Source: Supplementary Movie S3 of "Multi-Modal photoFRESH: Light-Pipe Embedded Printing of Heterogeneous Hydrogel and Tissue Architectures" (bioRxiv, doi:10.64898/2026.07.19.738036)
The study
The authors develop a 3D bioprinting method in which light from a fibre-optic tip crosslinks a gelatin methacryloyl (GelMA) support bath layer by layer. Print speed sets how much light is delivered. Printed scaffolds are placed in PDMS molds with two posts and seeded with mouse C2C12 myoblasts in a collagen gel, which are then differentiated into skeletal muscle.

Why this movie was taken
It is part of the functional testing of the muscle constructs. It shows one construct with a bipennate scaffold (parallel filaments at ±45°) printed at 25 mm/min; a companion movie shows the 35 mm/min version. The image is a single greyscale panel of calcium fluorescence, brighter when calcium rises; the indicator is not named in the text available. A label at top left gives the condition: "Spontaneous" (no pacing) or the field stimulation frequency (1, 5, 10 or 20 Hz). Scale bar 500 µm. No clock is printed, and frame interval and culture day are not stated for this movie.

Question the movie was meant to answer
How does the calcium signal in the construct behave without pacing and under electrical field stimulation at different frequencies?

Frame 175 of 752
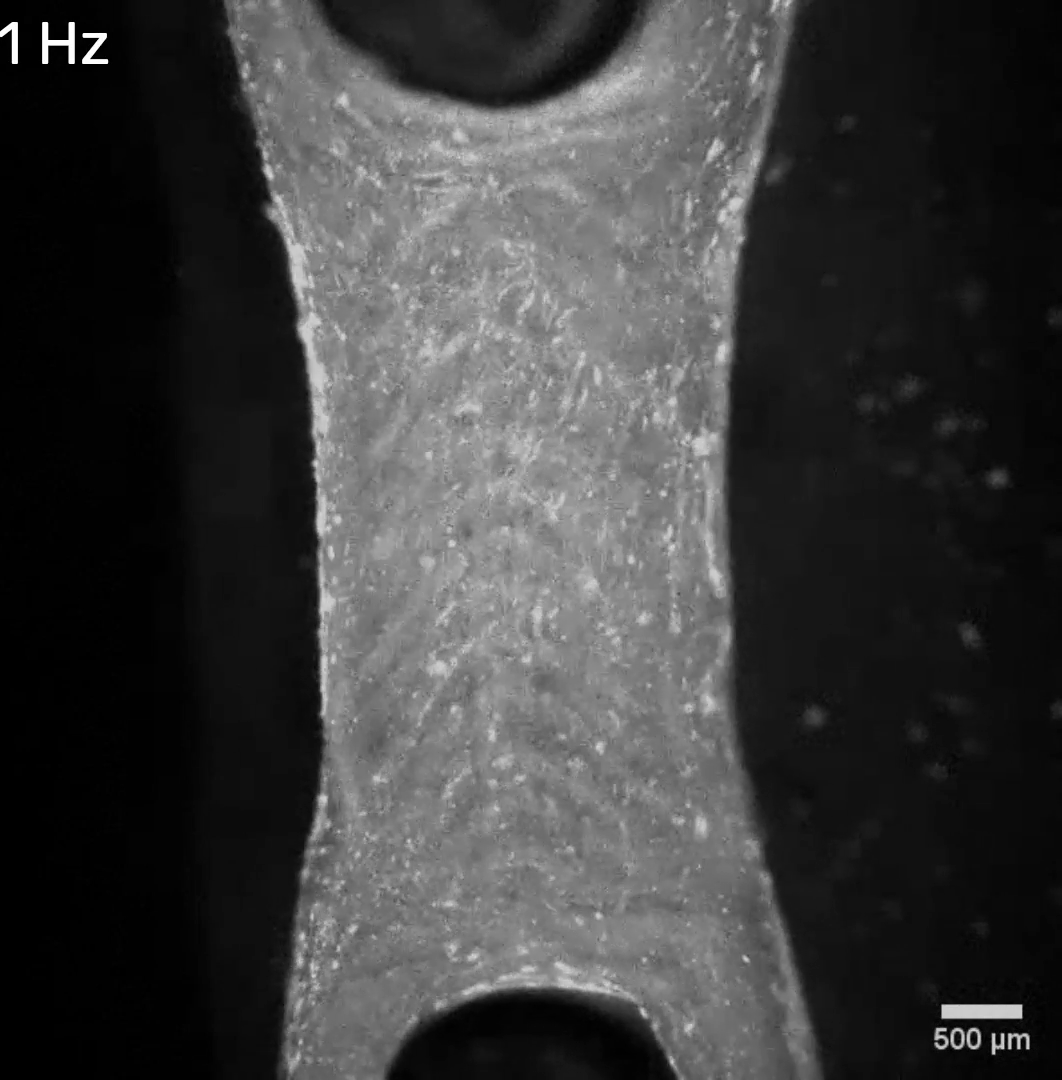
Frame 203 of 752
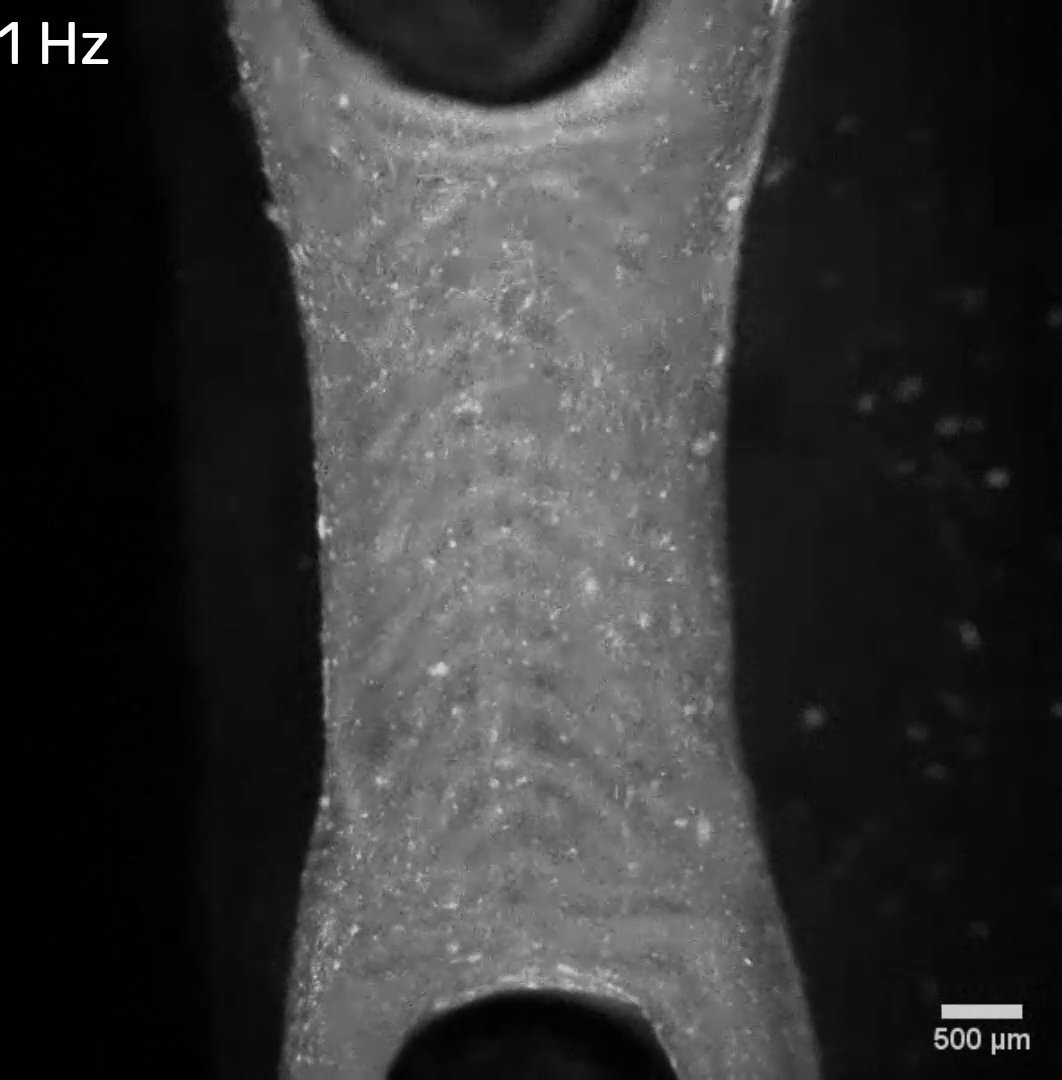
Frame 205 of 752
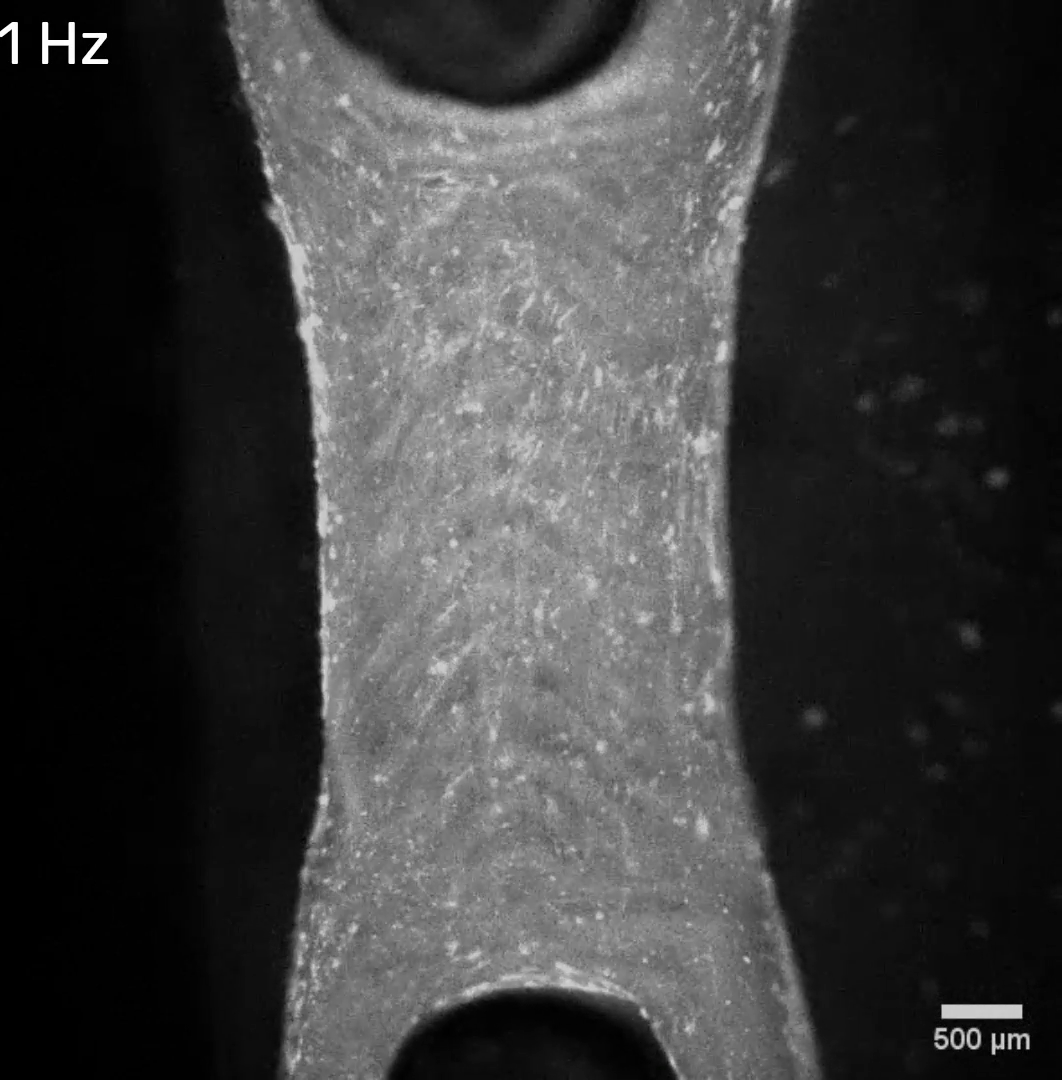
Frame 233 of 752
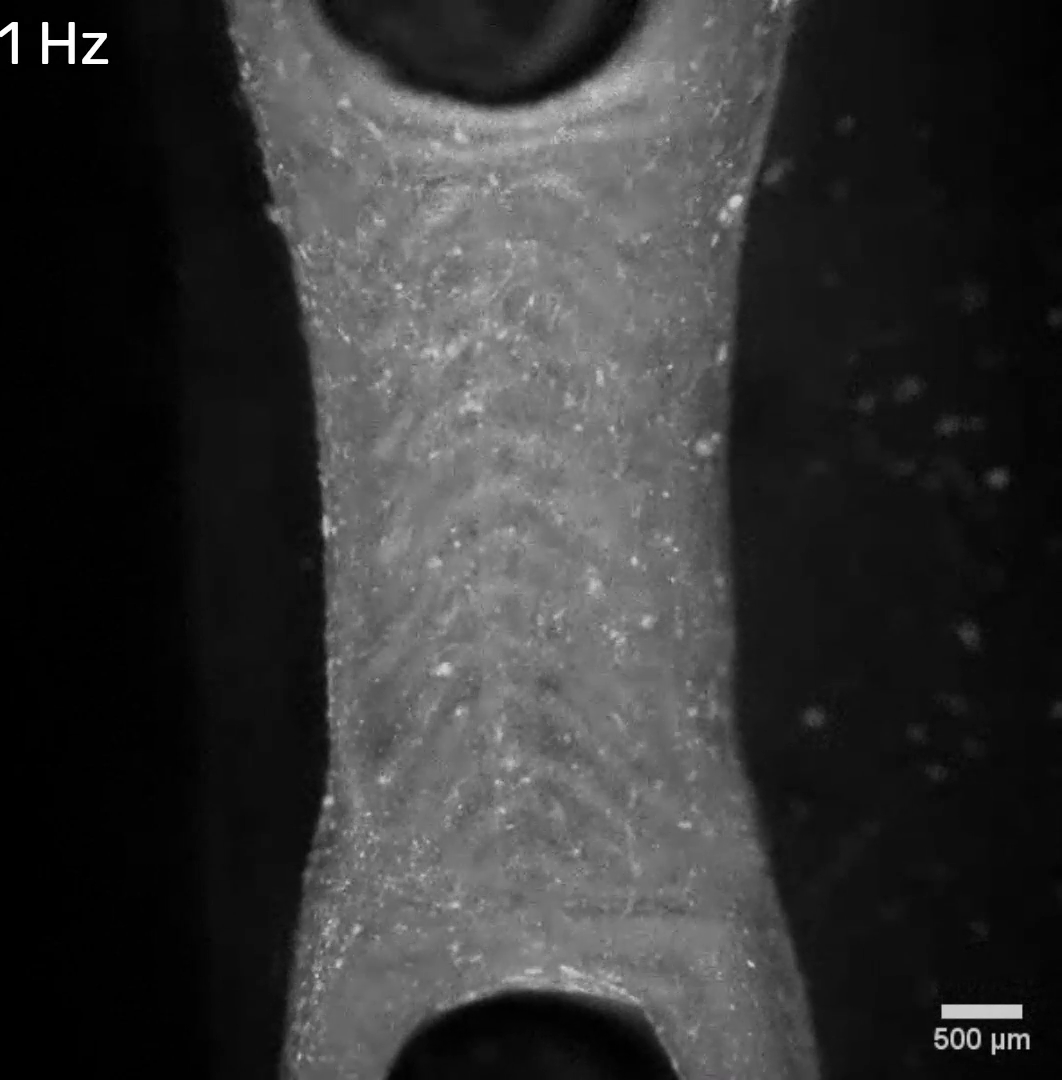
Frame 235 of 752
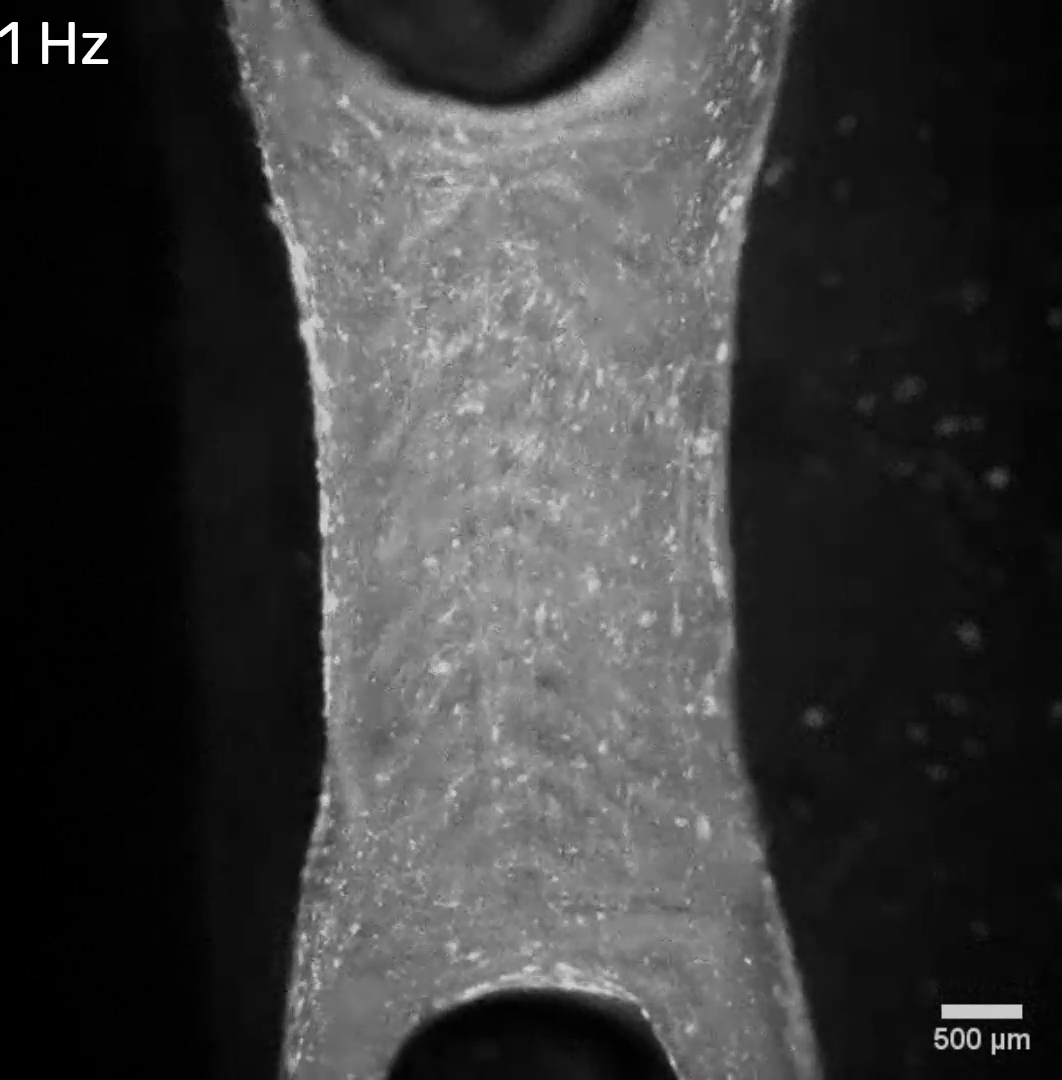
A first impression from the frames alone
Spontaneous margin rhythm appears to get faster, smaller and more confined before it stops during 1 Hz pacing. Unpaced, the band fired along about 3 mm at 103, 109, 113, 121, 129, 133, 139 and 145, about 6 frames apart on average. Between 1 Hz pulses it fired at 181, 185, 189, 195, 199 and 203 (mean about 4.4 frames), then 211, 215, 221, 225 and 231 (mean 5). These later events were mostly in the upper half, weakened through the second interval and were absent from 243 to 263, yet the same margin still answered pulses at 235 and 265. Simple run-down would more likely slow the rhythm. Faster, smaller events followed by silence suggest progressive depolarization with sodium channel inactivation, or release outrunning store refilling, with pulses possibly acting like overdrive suppression in a pacemaker (inference). Caveats: events were timed at about two-frame resolution, the clips may play at different rates, and a cut separates them.

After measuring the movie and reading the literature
Lab-grown muscle's own rhythm fades during pacing
In two of two lab-grown mouse muscle strips filmed under 1-per-second electrical pulses, the calcium flashes the tissue makes by itself weakened over the first few pulses, nearly stopping in one strip and only thinning in the other, while every pulse still triggered a response; whether the pulses cause the fade is untested.

What cannot be tested here comes first: there is one pacing run per construct, no recovery period, no equal-exposure unpaced control and no voltage. That pulses cause the fade is therefore an inference.

The construct fires on its own, mostly along its long margins. Unpaced, the right margin flashes every 6.3 frames on average, with no size trend over 21 events. In the 1 Hz clip, flashes number 3 before the first visible pulse, then 5, 5, 1 and 1 in successive gaps. The lower margin drops out first. Active-tissue brightening falls from 9.0 to 3.2%, while quiet tissue stays near 2.0%.

A stricter test chose margins by geometry alone and compared each gap with every unpaced window. The index falls from first to last gap in 4 of 4 margins across two constructs, and 3 of 4 end below their unpaced range. The exceptions matter. S4's right margin never leaves its unpaced range, S4 plateaus instead of stopping, its first gap is above its unpaced median, and S3's left margin was already low before the first visible pulse. The claim is thus a fade in 2 of 2 constructs, with near-silence in 1 of 2.

'Faster before it stops' does not hold as stated. Short intervals precede the first visible pulse and do not shorten further. The step occurs at an edit in both movies, so playback rate could create it.

The proposed depolarization or store depletion is weakly supported. S3 evoked responses are nearly flat and the resting signal falls in formerly active tissue. S4 evoked responses do shrink after the first pulse (left 57 to 36-50), though the first overlaps an ongoing event, so the mechanism is not excluded. Reduced excitability after paced responses is my preferred reading; no channel or pump is identified. Run-down during that recording is the main rival.

The paper does not report the fade. Text, captions and Methods give only that spontaneous and paced cycling occur. Fig. 4C, from other constructs, shows small bumps between pulses and no clear abolition; Figs 3 and S6 show no calcium. The nearest known effect is warm-up in myotonic muscle. C2C12 pacing work opened does not follow the spontaneous rhythm in the passages read.

Decisive test: native-rate imaging with pacing switched on and off repeatedly, matched unpaced exposure, and voltage imaging.

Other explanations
1. Coincidental run-down or light exposure in the second recording (about 30%). For: S3 left already low before the first visible pulse; recording order and gaps not stated. Against: no run-down in the unpaced clips; similar fall in two constructs. The reader's refuter, the same fade at the same time without pacing, is only partly tested.

2. Transient burst: the first S4 pulse raises activity, which then relaxes to a lower unpaced-like level (about 10% overall, stronger for S4). For: the S4 right pattern, 9.11 then 4.9-5.7, within the unpaced range. Against: S3 right and S4 left go below range.

3. First reader's depolarization with sodium-channel inactivation, or store depletion (about 10% together). For: some evoked loss. S4 evoked sizes fall after the first pulse (left 57, 36, 50, 48, 44; right 45, 33, 36, 36, 30), although the first peak starts from a lower baseline and overlaps an ongoing event; S3 upper margin ends at 88%. Against: S3 evoked sizes are otherwise flat (23-25 left, 24-27 right), the resting signal falls, and the rate does not climb progressively. An 80 V pulse could override partial inactivation, so it is not excluded.

4. Playback or sampling artefact, for the speed-up only (about 60% of that part). S3 and S4 step the same way at the same edit. Methods say 80 fps, while Fig. 4C spaces nominal 1 Hz pulses about 1.65 s apart.

5. Motion or display scaling as the cause of the fade (under 3%). S3 scale-bar brightness is steady through the 1 Hz clip and the quiet floor is flat. Edge positions vary by up to a few pixels.

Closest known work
Nearest: PMC3052176 (passages opened), warm-up in myotonia. Repeated contractions remove muscle after-activity; it cites recovery after a minute of rest, and ouabain not preventing recovery from transient paresis, which weakens a pump mechanism by analogy. Same: activity-dependent loss of excess activity while evoked contraction persists. Differs: adult muscle with reduced chloride conductance, slowed relaxation, force not calcium.

PMC11461784 (passages opened): 9AC-treated mouse EDL, relaxation near control after 6 twitches at 0.1 Hz. Differs likewise.

PMC3534077 (passages opened): C2C12 myotubes, a few spontaneously contracting, synchronised to 1 Hz pulses. Same cells and pacing; spontaneous activity between pulses not followed in passages read.

PMC5095645 and PMC4337710, passages opened: spontaneous bursts in cultured myotubes, and spontaneous plus evoked calcium in engineered muscle; no suppression by pacing in passages read.

Left as new: a free-running calcium rhythm in engineered C2C12 muscle fading over 2-4 pulses, in two constructs. Ten searches found no such report; open PMC titles and abstracts only. Fibrillation in denervated muscle is a lead from memory, not tested.

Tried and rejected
Progressive acceleration: intervals do not keep shortening. Pulse-locked phase reset: not distinguishable from a free-running rhythm (simulated p = 0.31). Full silencing as a general result: not seen in S4, whose right margin stays in its unpaced range. Suppression confined to late in each gap: no consistent early/late difference in S4. Native frames: only every second frame is decoded. Clip rate from event shape: too coarse. Return of spontaneous events at 5-20 Hz: gaps are filled by responses, and 10-20 Hz is aliased. S5: no unpaced clip.

